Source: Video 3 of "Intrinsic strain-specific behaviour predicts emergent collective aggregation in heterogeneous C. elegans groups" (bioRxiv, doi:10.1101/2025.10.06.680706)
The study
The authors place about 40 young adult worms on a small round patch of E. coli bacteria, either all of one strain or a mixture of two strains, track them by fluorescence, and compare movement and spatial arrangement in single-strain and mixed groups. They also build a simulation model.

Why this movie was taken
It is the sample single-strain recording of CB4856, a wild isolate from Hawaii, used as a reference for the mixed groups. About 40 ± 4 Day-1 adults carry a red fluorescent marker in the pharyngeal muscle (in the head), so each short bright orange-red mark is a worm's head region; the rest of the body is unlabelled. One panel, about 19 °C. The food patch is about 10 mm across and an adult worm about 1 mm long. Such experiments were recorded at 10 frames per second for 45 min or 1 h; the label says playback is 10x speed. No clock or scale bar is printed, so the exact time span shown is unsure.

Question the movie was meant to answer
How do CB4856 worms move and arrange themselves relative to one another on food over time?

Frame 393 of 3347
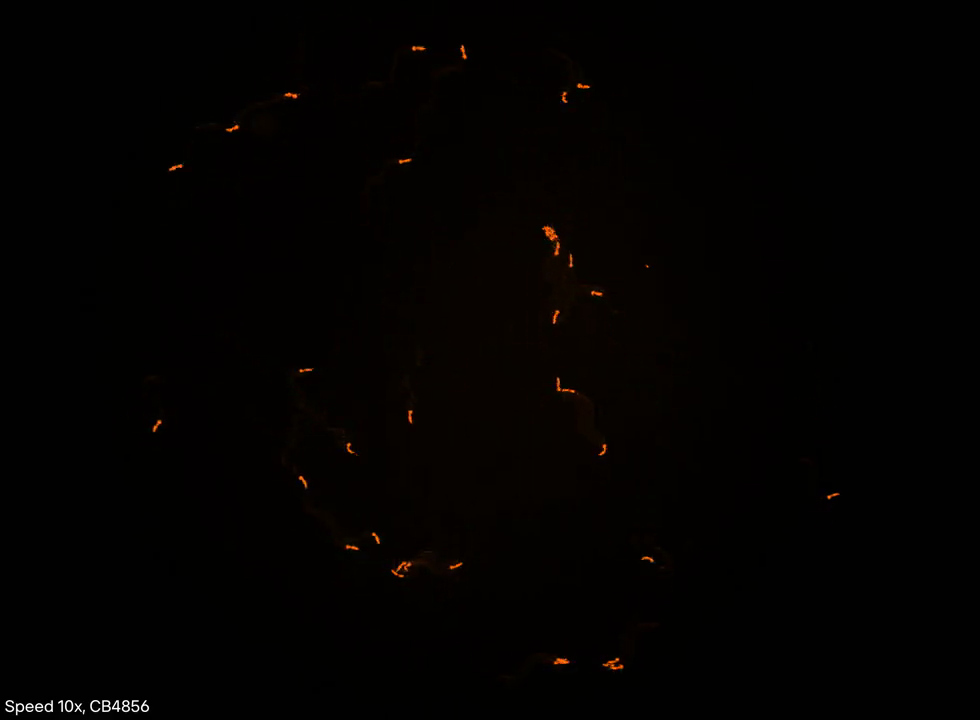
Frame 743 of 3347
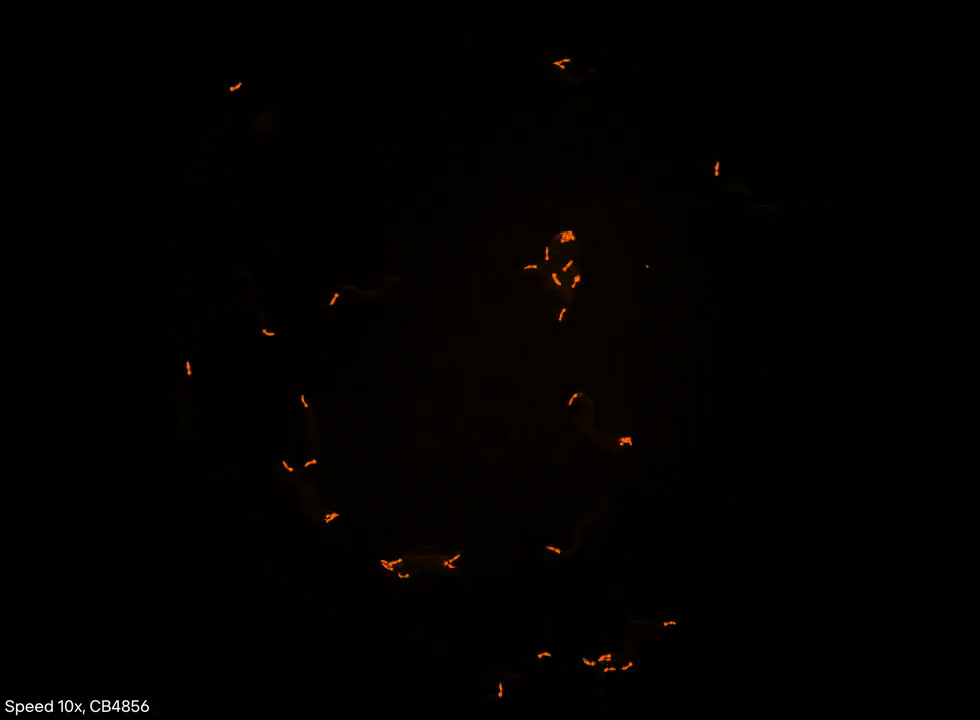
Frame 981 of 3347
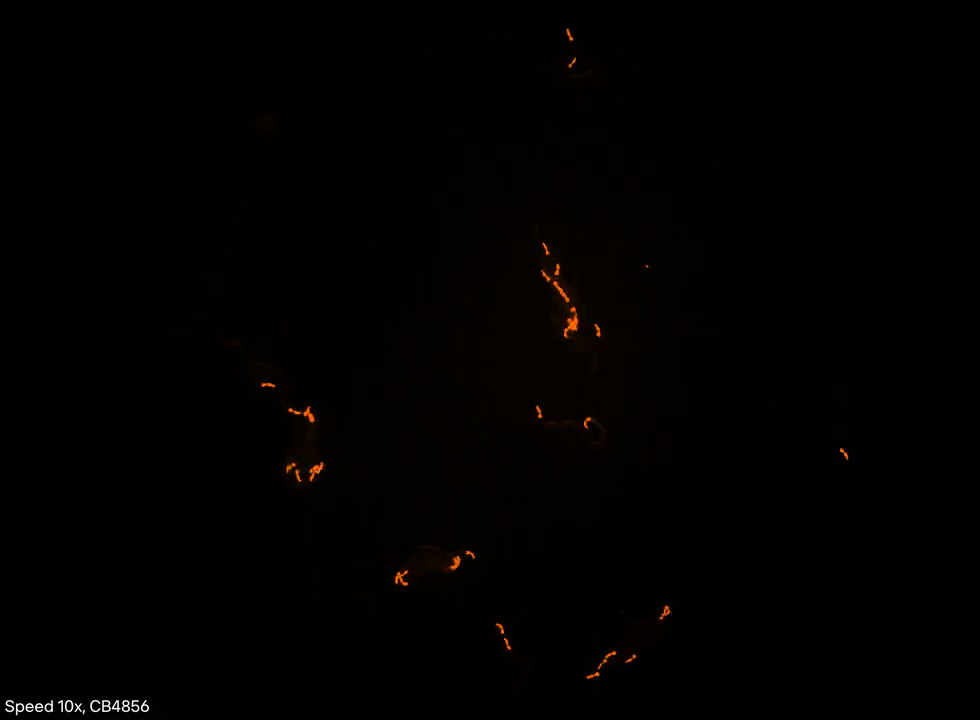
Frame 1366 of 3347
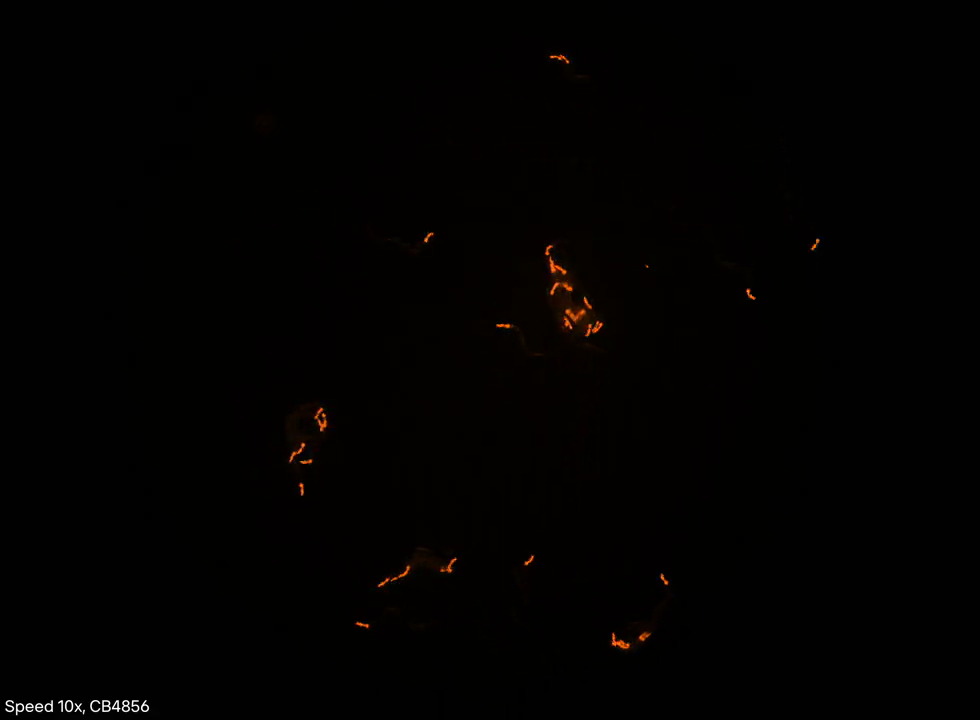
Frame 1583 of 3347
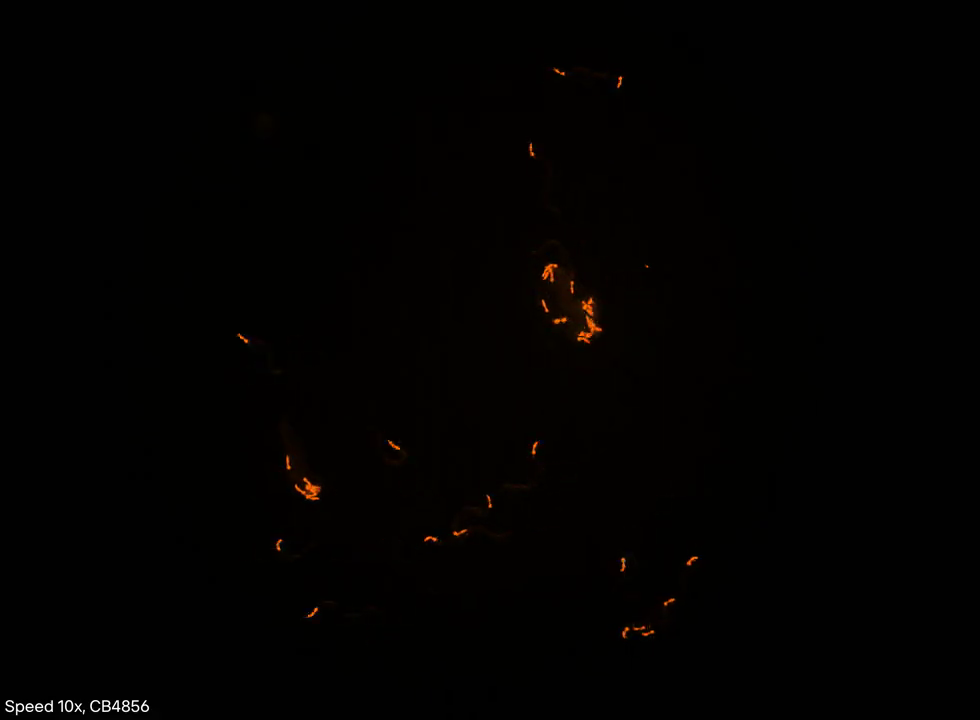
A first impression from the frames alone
The middle clump forms inside an area worms had left almost empty. In sampled frames from about 574 to 1435, CB4856 groups form a broken ring around an interior almost free of heads. Roamers cross it from about 1530. The new middle group gathers there by 2115-2178, as the upper clump thins. If worms graze down bacteria beneath long-lived clumps, this little-visited interior would hold the freshest food, giving the shift a direction that chance size fluctuation would not. The notes suggest depletion but do not mention the earlier vacancy. Alternatively, the interior is simply where paths between the upper and left groups cross. The vacancy and later filling are seen; the food explanation is inference.

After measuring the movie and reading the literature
New worm clump forms on little-used ground
In one recording of Hawaiian wild worms, a new clump formed where few worms had been early on, but worms were visiting the place more in the period before it formed, and food was never measured, so whether they were moving to uneaten bacteria cannot be told.

First, the limit: the claim that worms moved to fresher food needs a measure of bacteria and more CB4856 recordings. Neither is available, so the food explanation is untested. Its weaker prediction, that earlier use of a place lowers later use, gave mixed results.

Seen: about 40 CB4856 worms settle into separate groups round an interior with few heads. The later middle site held 0-0.14 worms in frames 200-1200, under one until 2000, 5.1 in 2100-2200 and 11.2 in 2600-2800. This is one clump in one movie.

How special was that emptiness? Over the lawn, it was modest: the 20th percentile in frames 600-1400, 29th among random unclumped squares. Within the central lawn away from clumps it was extreme, the lowest for two of three positions tested. Yet the place was not empty to the end. A worm was there in 45% of frames from 1400 to 1800, and for 1400-2000 it ranked above the median.

The start can be followed. Between frames 1939 and 2047 one to three worms drift left into the site. The middle then gains about six while the upper clump loses about seven and the left is level. That the upper clump supplied them is inferred from net counts.

Against a food rule: 3 of 3 new clumps in the mixed movie formed on well-visited ground, npr-1 gave no qualifying case, and away from clumps earlier use did not predict lower use in the next window in this movie (mean +0.09, 4 of 11 negative), npr-1, the mixture or N2. The authors' simulation, whose figure shows no food term, gave percentiles like the mixed movie's (3 of 3 at 81st-95th).

For a food rule: 3 of 4 long-held spots here were abandoned and not retaken, the fourth recovered only partly, and the longer-lag relation is slightly negative (-0.05, 5 of 9). A first, positive re-use result was mostly clump drift and is withdrawn.

Social nucleation and recruitment is the simplest account (about 60%); local depletion stays possible (about 30%) and could act with it.

The source paper says aggregates disperse and form new ones, and all its figures and supplementary figures were viewed without finding clump positions over time. The nearest opened paper, PMC6522220, reports npr-1 clusters that move, disperse and re-form, with depletion proposed. What is left is a single CB4856 example of unproven cause.

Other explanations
1. Local food depletion shifts clumps to fresher ground, about 30%. FOR: 3 of 4 long-held spots left and not retaken; depletion proposed for npr-1 swarming (PMC6522220); no-peptone plates limit bacterial growth. AGAINST: site visited above average in frames 1400-2000; 3 of 3 MIX-2 new clumps on well-visited ground; no avoidance in the lag-1 test; the authors call the setting resource-rich. Untested directly. It can act together with the best explanation.
2. Path crossing between upper and left groups. FOR: visits rise in 1400-1800, worms bridge the groups in 2131-2179. Not separable here from nucleation; counted within the 60%.
3. Oxygen, CO2 or pheromone cues other than food, about 8%. Untested.
4. Artefact (splice, missed heads, drift), about 2%. Head count is 38-40 from frame 1200 on, and a fixed bright speck was found at one place, (647,266).

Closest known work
Nearest, opened: PMC6522220 (Ding et al. 2019, passages). Forty npr-1 worms form clusters that move over food like a self-avoiding persistent random walk, begin moving about when food is locally depleted, and occasionally disperse and re-form elsewhere. Same: clusters leaving old ground and re-forming, and the fresh-food idea. Different: npr-1; here CB4856. Left as new: one CB4856 example with its site history; its cause is untested.
PMC7202895 (Demir et al. 2020, opened, passages): patterns and swarming of thousands of worms governed by oxygen, bacteria and density; far larger groups.
PMC3527333 (title and abstract opening only): genetics of N2/CB4856 aggregation. PMC12665682 (title and abstract opening only): review of collective behaviour.

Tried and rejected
Background glow as a bacteria proxy: it fades at clumped and unclumped sites alike (interior 9 to 4, upper 12 to 4, right 6 to 2, top 6 to 2 summed grey levels) and is coarse compressed signal; bleaching, light and bacteria cannot be separated.
My first correlation test (+0.18 to +0.27) was inflated by slow drift of clumps; with ground near clumps removed it falls to 0.00-0.12, so positive re-use is not claimed.
My earlier claim that the upper and left groups re-used old ground was withdrawn: at 35 px the left group left (300,470) for ground 70 px or more away, and the upper recovered only partly.
First new-clump test counted edges of drifting clumps; the first strict one missed the known middle event and was not used as a zero. The final version recovers it.
Frame-to-second conversion was left open. Scale of about 85-100 px per mm is read from Figs 1a and 2a.

